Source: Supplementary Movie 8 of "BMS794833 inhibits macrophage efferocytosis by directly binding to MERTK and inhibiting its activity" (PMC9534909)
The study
The authors test a small-molecule kinase inhibitor against MERTK, a receptor tyrosine kinase of macrophages, and set up live-imaging assays for the uptake of apoptotic cells (efferocytosis) and of foreign particles (phagocytosis) by macrophages derived from human monocyte lines.

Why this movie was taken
It is part of setting up the phagocytosis assay, with no inhibitor mentioned for it. U-937 human monocytic cells (50,000 per well of a 96-well plate) were treated with 100 nM PMA for 2 days to differentiate them into macrophages, then combined with 20 µg per well of pHrodo Red S. aureus Bioparticles. Companion movies show particles alone and THP-1 macrophages with particles. Single panel: grey is bright field; the overlaid orange-red is pHrodo Red, a pH-sensitive dye that is colourless at neutral pH and fluoresces in acidic surroundings (about pH 5-6). Images were taken every 1 h for 24 h. No clock or scale bar is printed.

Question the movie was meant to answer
Does the pHrodo signal change over time when U-937 macrophages are given the particles and, if so, when and where?

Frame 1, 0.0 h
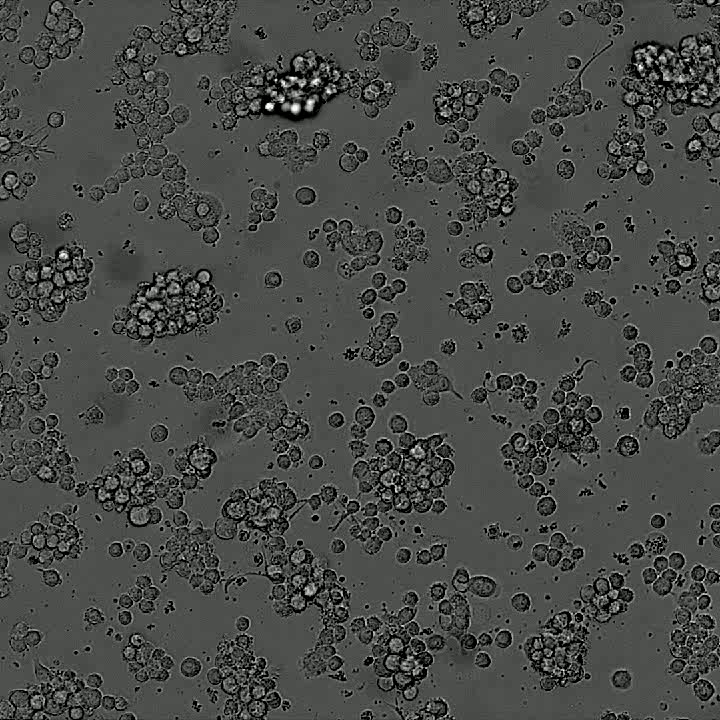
The U-937 cells have been pushed by PMA, a diacylglycerol mimic that activates protein kinase C, to stop dividing, attach and become macrophage-like. Such cells normally bind bacterial particles through scavenger, complement and other receptors, wrap them in actin-driven membrane and seal them into phagosomes. Each phagosome then fuses with endosomes and lysosomes while the V-ATPase pumps in protons. The killed S. aureus particles carry pHrodo Red, so the dye reports arrival in an acidic compartment rather than binding or engulfment itself, and the hourly images will test when and in which cells that happens.

At the start, the differentiated population is uneven: most cells are still round, alone or heaped in multilayered clusters probably held by cell-cell adhesion, while a few have flattened or put out long thin processes, the more macrophage-like form. Small dark specks and irregular clumps lie between the cells and against some of them; these are probably the bioparticles, though some could be cell debris. Neither the cells nor the specks show any pHrodo signal, so no detectable load of particles has yet reached acidic phagosomes. Some particles may already be bound, or inside compartments still near neutral, which this dye cannot reveal.

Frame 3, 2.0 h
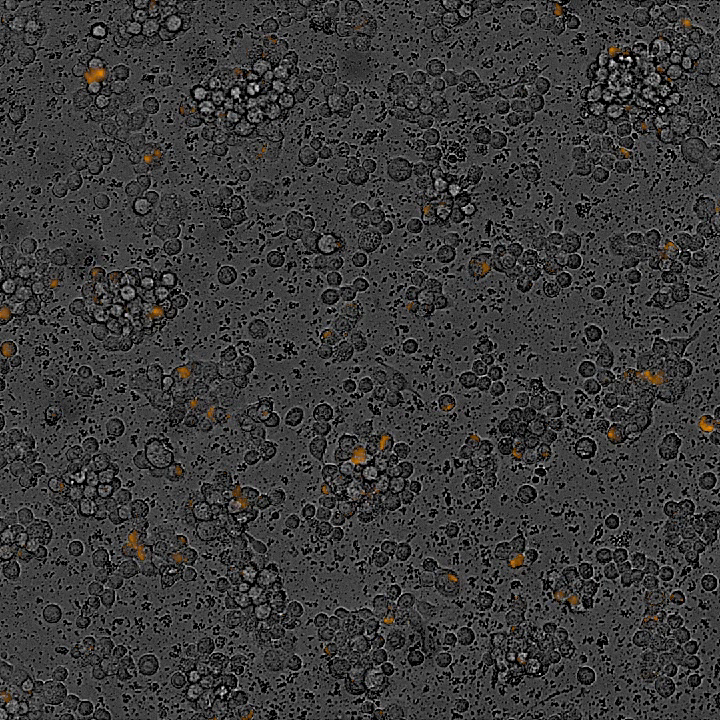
Some U-937 macrophages have now taken up particles and acidified them. pHrodo signal is faint in a handful of cells at 1 h, and by 2 h brighter patches mark many more cells and clusters. Over the same interval far more dark specks settle around the cells, which supports reading them as bioparticles. Those lying free stay unlit, so the medium is not acidic enough to switch on the dye.

The patches are compact and often sit to one side of a cell, as expected if several particles share neighbouring phagosomes. Single cells light up too, so acidic clefts inside clusters cannot explain all the signal. In other macrophages phagosomes acidify within tens of minutes of closing, so settling, contact and engulfment probably set much of this delay.

Most cells remain dark despite particles beside them, perhaps because PMA differentiated them unevenly, or because their particles are only bound or not yet acidified.

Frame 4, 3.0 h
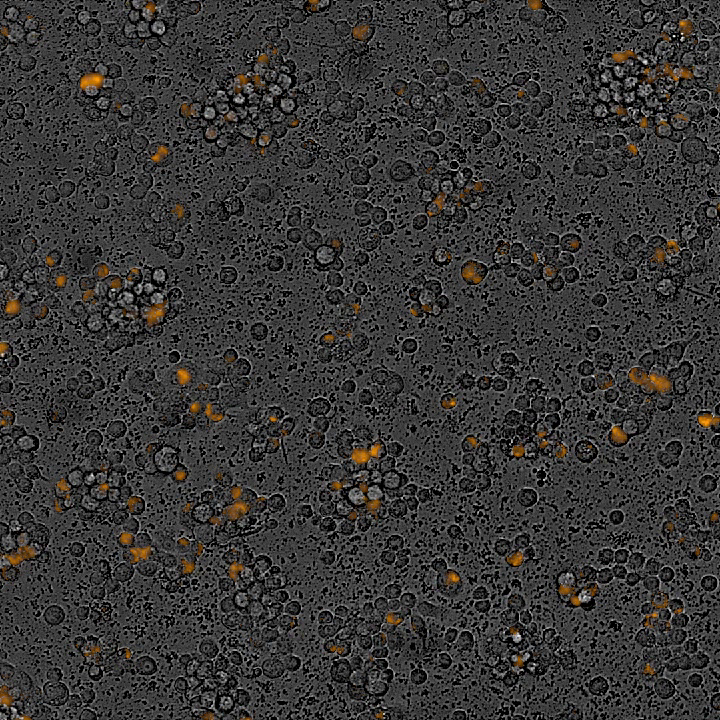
Uptake and acidification are now building in two ways: more U-937 macrophages become pHrodo-positive, and several that were already positive carry more signal. A small cell beside one large round cell had a faint spot at 2 h and now glows over much of its body, while patches in neighbouring clusters have enlarged in place. Other cells that were dark an hour ago have lit up.

Growth within single cells probably reflects repeated engulfment plus further proton pumping in phagosomes closed earlier; hourly images of total signal cannot separate these. Particles free between the cells are still abundant and unlit, so supply is not limiting and the signal still depends on cells.

In several clusters the lit cells lie mainly along the rim, perhaps because cells there meet settled particles more easily than those piled in the middle. Many single round cells among particles remain dark, so the population is still uneven in uptake, acidification or both.

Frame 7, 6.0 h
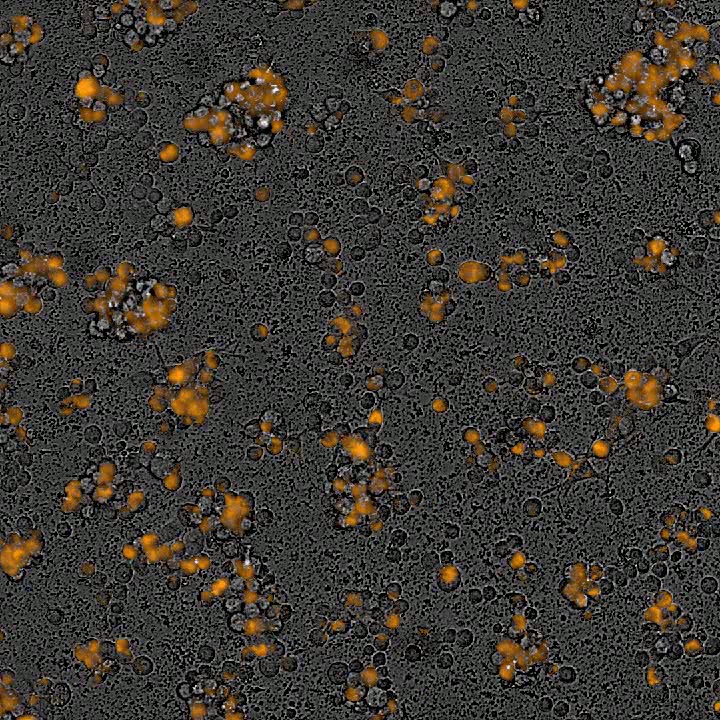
The U-937 macrophages keep loading acidic compartments hour after hour, and pHrodo signal now marks part of nearly every large cluster. The rise is progressive, with no sudden switch or sign of a plateau. Individual cells fill up: a large oval cell with a patch at 3 h now glows across most of its body, probably because phagosomes have multiplied, though out-of-focus light also blurs them together.

Signal has spread beyond the cluster rims into several interiors, so the rim bias I noted probably reflected earlier access to particles more than an inability of inner cells to engulf. Positive cells also gather: a loose group has drawn into a compact cluster, concentrating signal by movement as well as uptake. Some positive cells bear long processes, but many bright ones are still round, so spreading is not required for uptake.

The large round cell beside its glowing small neighbour stays dark, as do many single cells. Particles carpeting the gaps also remain unlit, so the medium still is not activating the dye.

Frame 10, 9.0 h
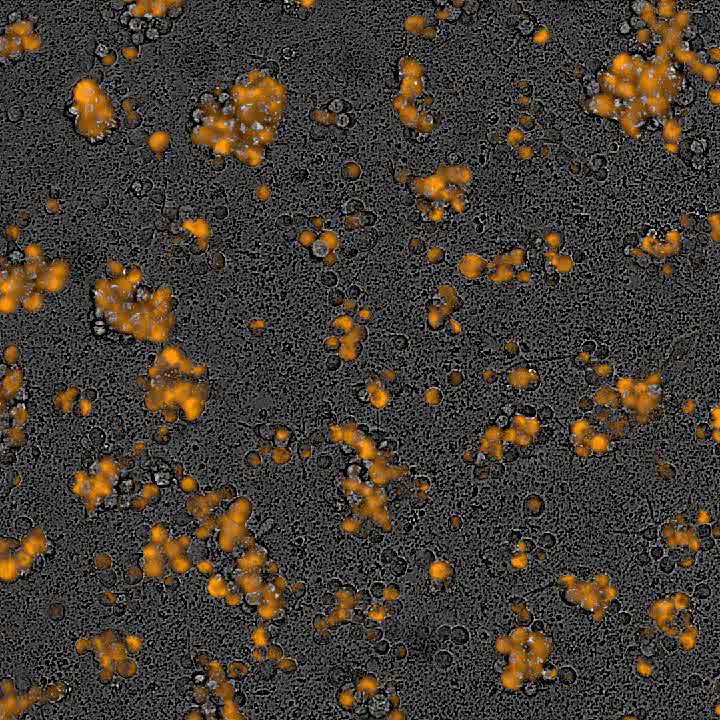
The U-937 macrophages are still loading and acidifying particles, and they are also pulling together. pHrodo signal now fills most of the largest clusters, where many inner cells were dark at 6 h, so cells in the piles were mostly late to light up rather than incapable. Some scattered round cells also show a first dim signal, although others stay dark.

Movement adds to the brightening. A loose trio becomes one compact, smooth-edged mass, and separate groups join into a chain. Another cluster closes on its larger neighbour while the long processes seen on that side disappear, perhaps because they adhered and contracted. Phorbol ester is known to make U-937 cells form firmly attached three-dimensional aggregates, and their β2 integrin CD11b is needed for the attachment (PMC3191470). Integrin adhesion is therefore a plausible cause here, though shared particles could also help bind cells.

As cells overlap, lit area will increasingly understate further uptake, while stacked cells exaggerate local brightness. Particles between cells remain plentiful and unlit, so acidification is still confined to the cells.

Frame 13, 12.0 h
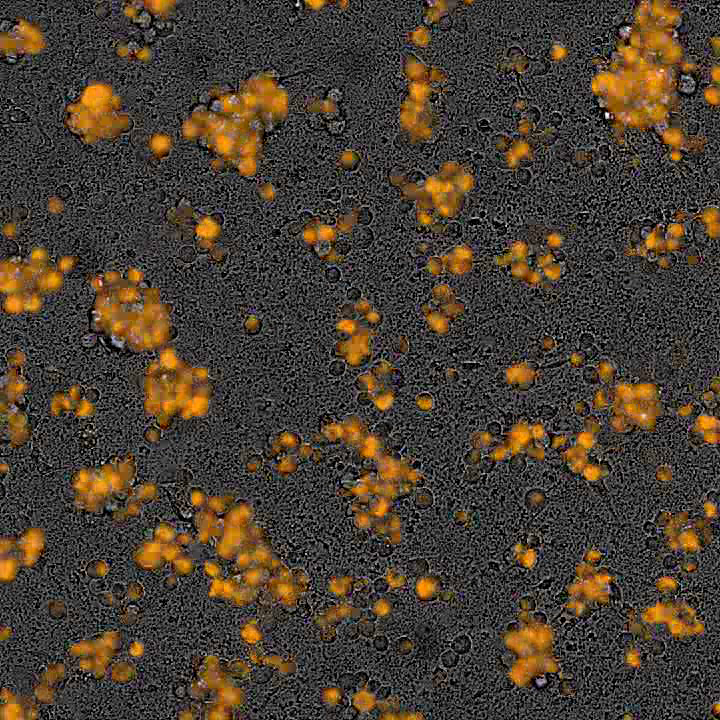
The U-937 macrophages now mostly add to loads they already carry, and fewer dark cells turn positive than earlier. Total pHrodo signal still rises by about a third between 9 and 12 h, while only about three new lit spots per hour appear apart from older ones. Signal becomes more even across the big clusters, where many unlit gaps and rim cells at 9 h are now covered, although overlap and blur contribute. Most cells that lit up early stay bright, so their phagosomes probably remain acidic and retain the dye. One large round cell keeps only a small dim patch throughout, and unlit single cells persist beside particles, which suggests differences in phagocytic capacity, perhaps from uneven PMA differentiation.

The cells also exchange neighbours. Two separate clusters reach toward each other by 10 h and become a loose chain, while one of them pulls away from its former larger neighbour. Elsewhere, an oval cell leaves its group as the rest joins a nearby pair. Clustering is therefore reversible: adhesions are made and broken while the cells keep their acidified cargo.

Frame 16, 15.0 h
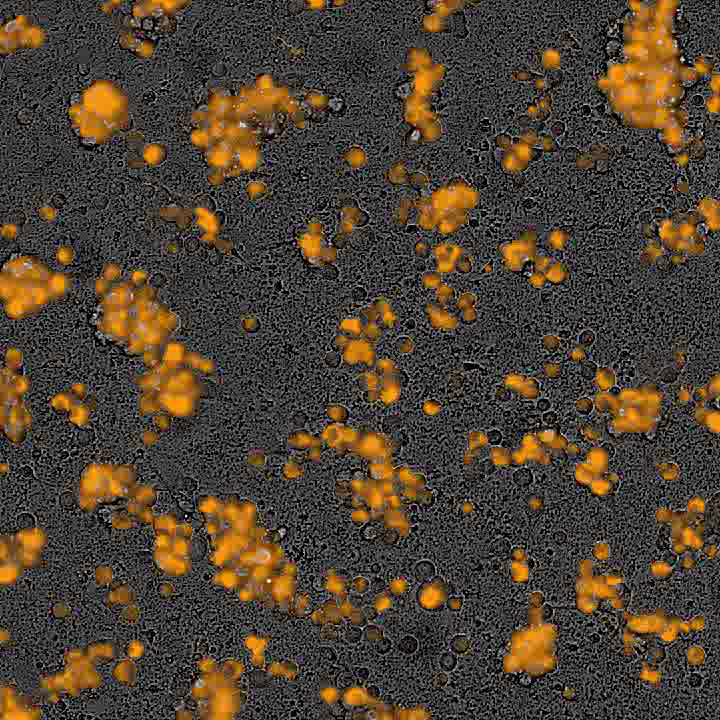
The U-937 macrophages are still adding to their acidified cargo, although more slowly than before 9 h. Total pHrodo signal rises by about a fifth from 12 to 15 h, and almost all of it comes from cells and clusters that were already lit. Very little of the lit area has reached the display maximum, so the slowing is not mainly saturation. Free particles are still plentiful and unlit, so gross depletion probably does not explain it either. More likely, most competent cells are already positive and the rest engulf poorly.

Single cells differ in outcome. A large round cell that stayed dark beside particles begins to glow dimly by 14-15 h, so some cells are late rather than incapable. Another round cell had held a small patch since about 9 h and loses it by 14 h while it stays in view, so its cargo was expelled, detached or no longer acidic. Bleaching is unlikely because other cells brighten.

Meanwhile the cells keep remodelling their contacts. A short file of bright cells stretches out by 13 h, then draws into a tight group by 15 h as its bridge to the neighbouring chain opens. Another loose group compacts and separates from the large cluster beside it. Adhesion and cortical actomyosin tension probably drive this. Local brightening where cells compact partly reflects stacking.

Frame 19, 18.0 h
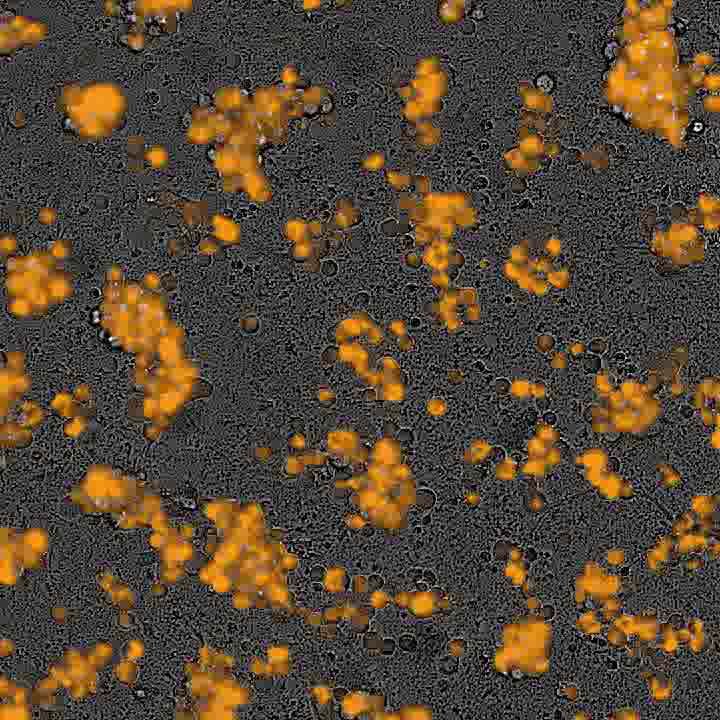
The U-937 macrophages are still accumulating acidified cargo while they rearrange. Total pHrodo signal rises by about 16% from 15 to 18 h, more slowly than at its fastest between 3 and 9 h, so uptake or acidification is slowing without having reached a plateau. Few separate cells newly light up, and most of the gain is in clusters that were already positive. One large round cell that was barely lit at 15 h brightens about threefold, so late starters still contribute, while other round cells stay dark even against bright clusters. Most lit cells keep their signal as they move, but a few dim singles fade, so retention is common rather than universal.

Much of the change in pattern comes from cells moving. Two neighbouring clusters close into one continuous band by 17 h, and another large cluster extends a limb that takes in a bright single cell. A file of cells curls into a rounded group by 16-17 h, then opens out again by 18 h and meets the cluster beside it. A compact trio stretches into a line. These reversals fit a changing balance between cell-cell adhesion and actomyosin pulling, though forces are not visible here. Particles between cells remain unlit.

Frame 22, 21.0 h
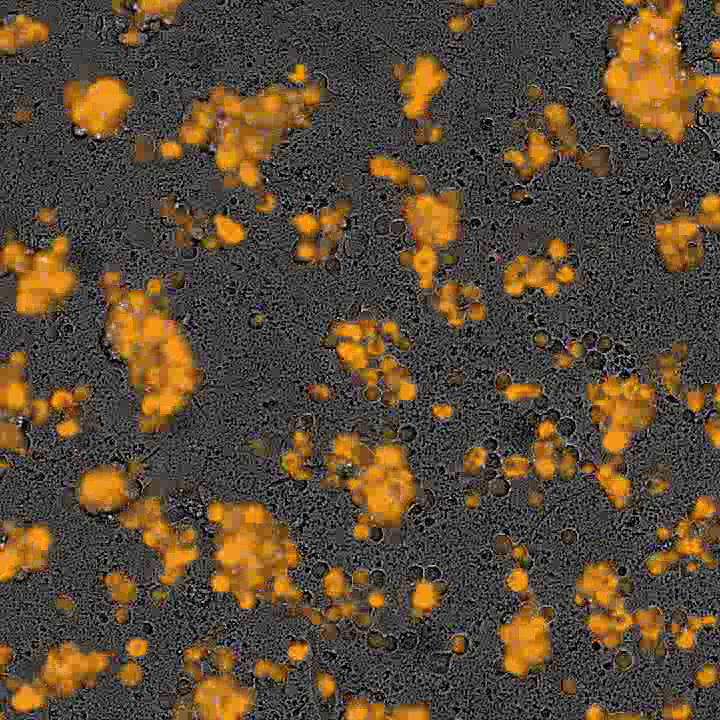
The U-937 macrophages go on loading slowly and continue to trade neighbours. Total pHrodo signal gains about another 12% from 18 to 21 h, with only a few new positive cells standing apart from the old ones. Some large round cells that looked unlit now show dim signal, and one that began late keeps brightening, so some are probably slow or weak phagocytes. Others remain dark beside particles, and a single cell with a small patch has almost lost it.

A short chain of bright cells stretches toward a neighbouring large cluster by 19 h. Its leading cell touches that cluster at 20 h and is joined to it at 21 h while the others stay behind, which fits new adhesion outcompeting an older contact. Another cluster rounds up and narrows its contact with the file of cells next to it, probably as cortical tension rises, although the two remain close.

In a few bright cells the signal surrounds a darker centre, perhaps because phagosomes pack around the nucleus or a vacuole. Particles between cells remain unlit, so even at 21 h acidification still requires cells.

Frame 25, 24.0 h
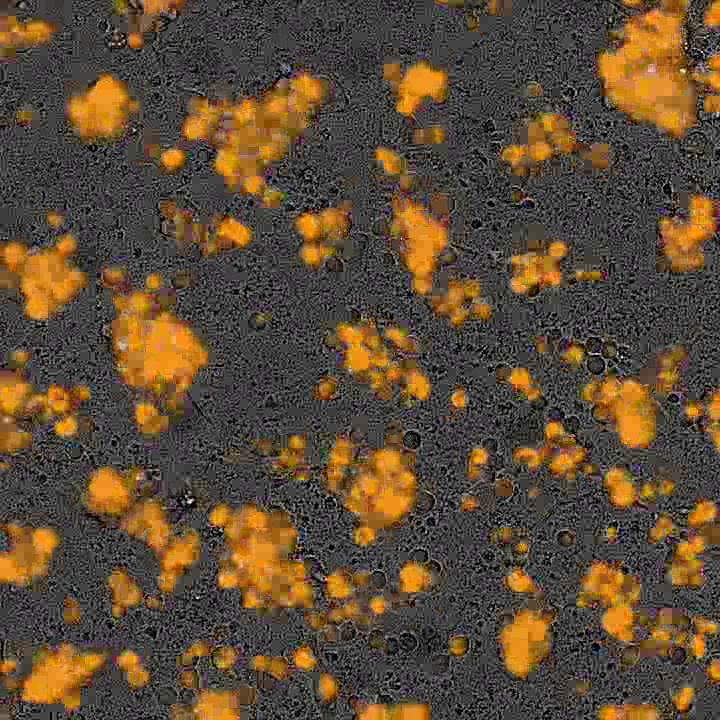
The U-937 macrophages end the day with their largest load of acidified cargo, while clusters still tighten and break contacts. A large cluster lies close to the bright cells below it at 22 h, then draws back by 23 h and rounds into a smooth mass by 24 h, leaving them behind as a separate pair. A long cluster elsewhere also shortens and rounds, with a small tail remaining. Cortical actomyosin tension probably outcompetes weak adhesions here. A bright cell with a dark centre is pulled into the group above it by 22 h.

pHrodo signal hardly spreads to new cells, and the total rises only about 7% from 21 to 24 h, the slowest gain since signal became widespread. The curve is flattening but has not clearly stopped, and the brightest clusters are near the display limit. Some round cells stay dark, and one that carried a dim patch for many hours fades. Particles between cells remain unlit. Overall, the signal appears from 1-2 h, rises fastest from about 3 to 9 h and keeps growing ever more slowly to 24 h, mostly within cells that hold it. That fits phagocytosis into acidic compartments, although this movie alone, without an uptake or V-ATPase block, cannot prove engulfment.

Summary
PMA-differentiated U-937 cells probably engulf killed S. aureus particles into phagosomes, which normally acidify as the V-ATPase pumps in protons and lysosomes fuse. pHrodo therefore reports arrival of particles in acid, while binding and engulfment themselves stay dark. At 0 h the cells are mixed, mostly round and clustered with a few spread or bearing processes, and none is lit. Faint signal appears in a handful of cells at 1 h and is clear in many by 2 h. Newly lit spots apart from older ones are most frequent from 2 to 4 h, about 30 per hour in the field, and fall to about 3 per hour from 8 h. By 3 h several clusters are lit mainly at their rims, and between 6 and 9 h signal spreads into cluster interiors and individual cells fill. Later gains come mostly from cells and clusters already lit. The total keeps rising, ever more slowly, to 24 h. Most lit cells keep their signal, though a few dim singles fade. Throughout, cells join, stretch, separate and compact, probably through adhesion and actomyosin tension, which the movie does not show directly.

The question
Yes. pHrodo signal rises from none at 0 h to faint at 1 h and clear at 2-3 h, climbs fastest from about 3 to 9 h and reaches half its final total near 10 h. It stands at about 59% at 12 h, 72% at 15 h, 84% at 18 h and 93% at 21 h, so it slows without a clear plateau. The signal lies in cells and cell clusters, while free particles stay unlit. In the particles-alone companion no particle lights up in 24 h, so the signal needs cells; in the THP-1 companion it also rises to 24 h. In mouse bone-marrow macrophages given ten times the particle concentration or so, the same kind of particle gave a plateau by about 5 h (PMC5012892), so these U-937 cells are slow or staggered. The movie answers mechanism only partly: it cannot separate engulfment from acidification rate, resolve phagosomes or prove internalisation. Stacked cells, and late on the display limit in the brightest clusters, make the total approximate. An uptake block and a V-ATPase block would complete the case.

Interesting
First, single cells differ widely. Some round cells stay dark to 24 h beside particles and lit neighbours, yet one stays dark until 13 h, lights from 14 h and brightens to the end. Uneven PMA differentiation could leave slow or poor phagocytes. The differences are clear, the cause a guess. Sorting dark and bright cells for CD11b, scavenger receptors and viability, with a pH-independent particle label, would separate poor uptake from poor acidification.

Second, signal can be lost. One round cell gains a patch at about 9 h and loses it by 14 h while staying in view, and a few other dim singles fade later. Loss of acidity, expulsion or detachment of the cargo could explain this; bleaching is less likely because neighbours brighten. It rests on few cells, so a pH-independent label and more frequent imaging are needed.

Third, clusters compact and break apart while loaded, as between 18 and 24 h. Integrin adhesion and cortical tension could drive this, and cargo might strengthen it. The movement is certain, any link to cargo unknown. Comparing cells without particles, with inert beads, and with β2-integrin or myosin II blocked would test this.

Fourth, several clusters light up at their rims at 3 h and inside by 6-9 h. Inner cells may meet particles later, or lit cells may move inward; stacking limits confidence to moderate. Confocal tracking of labelled cells, compared with dispersed cells, would distinguish these.

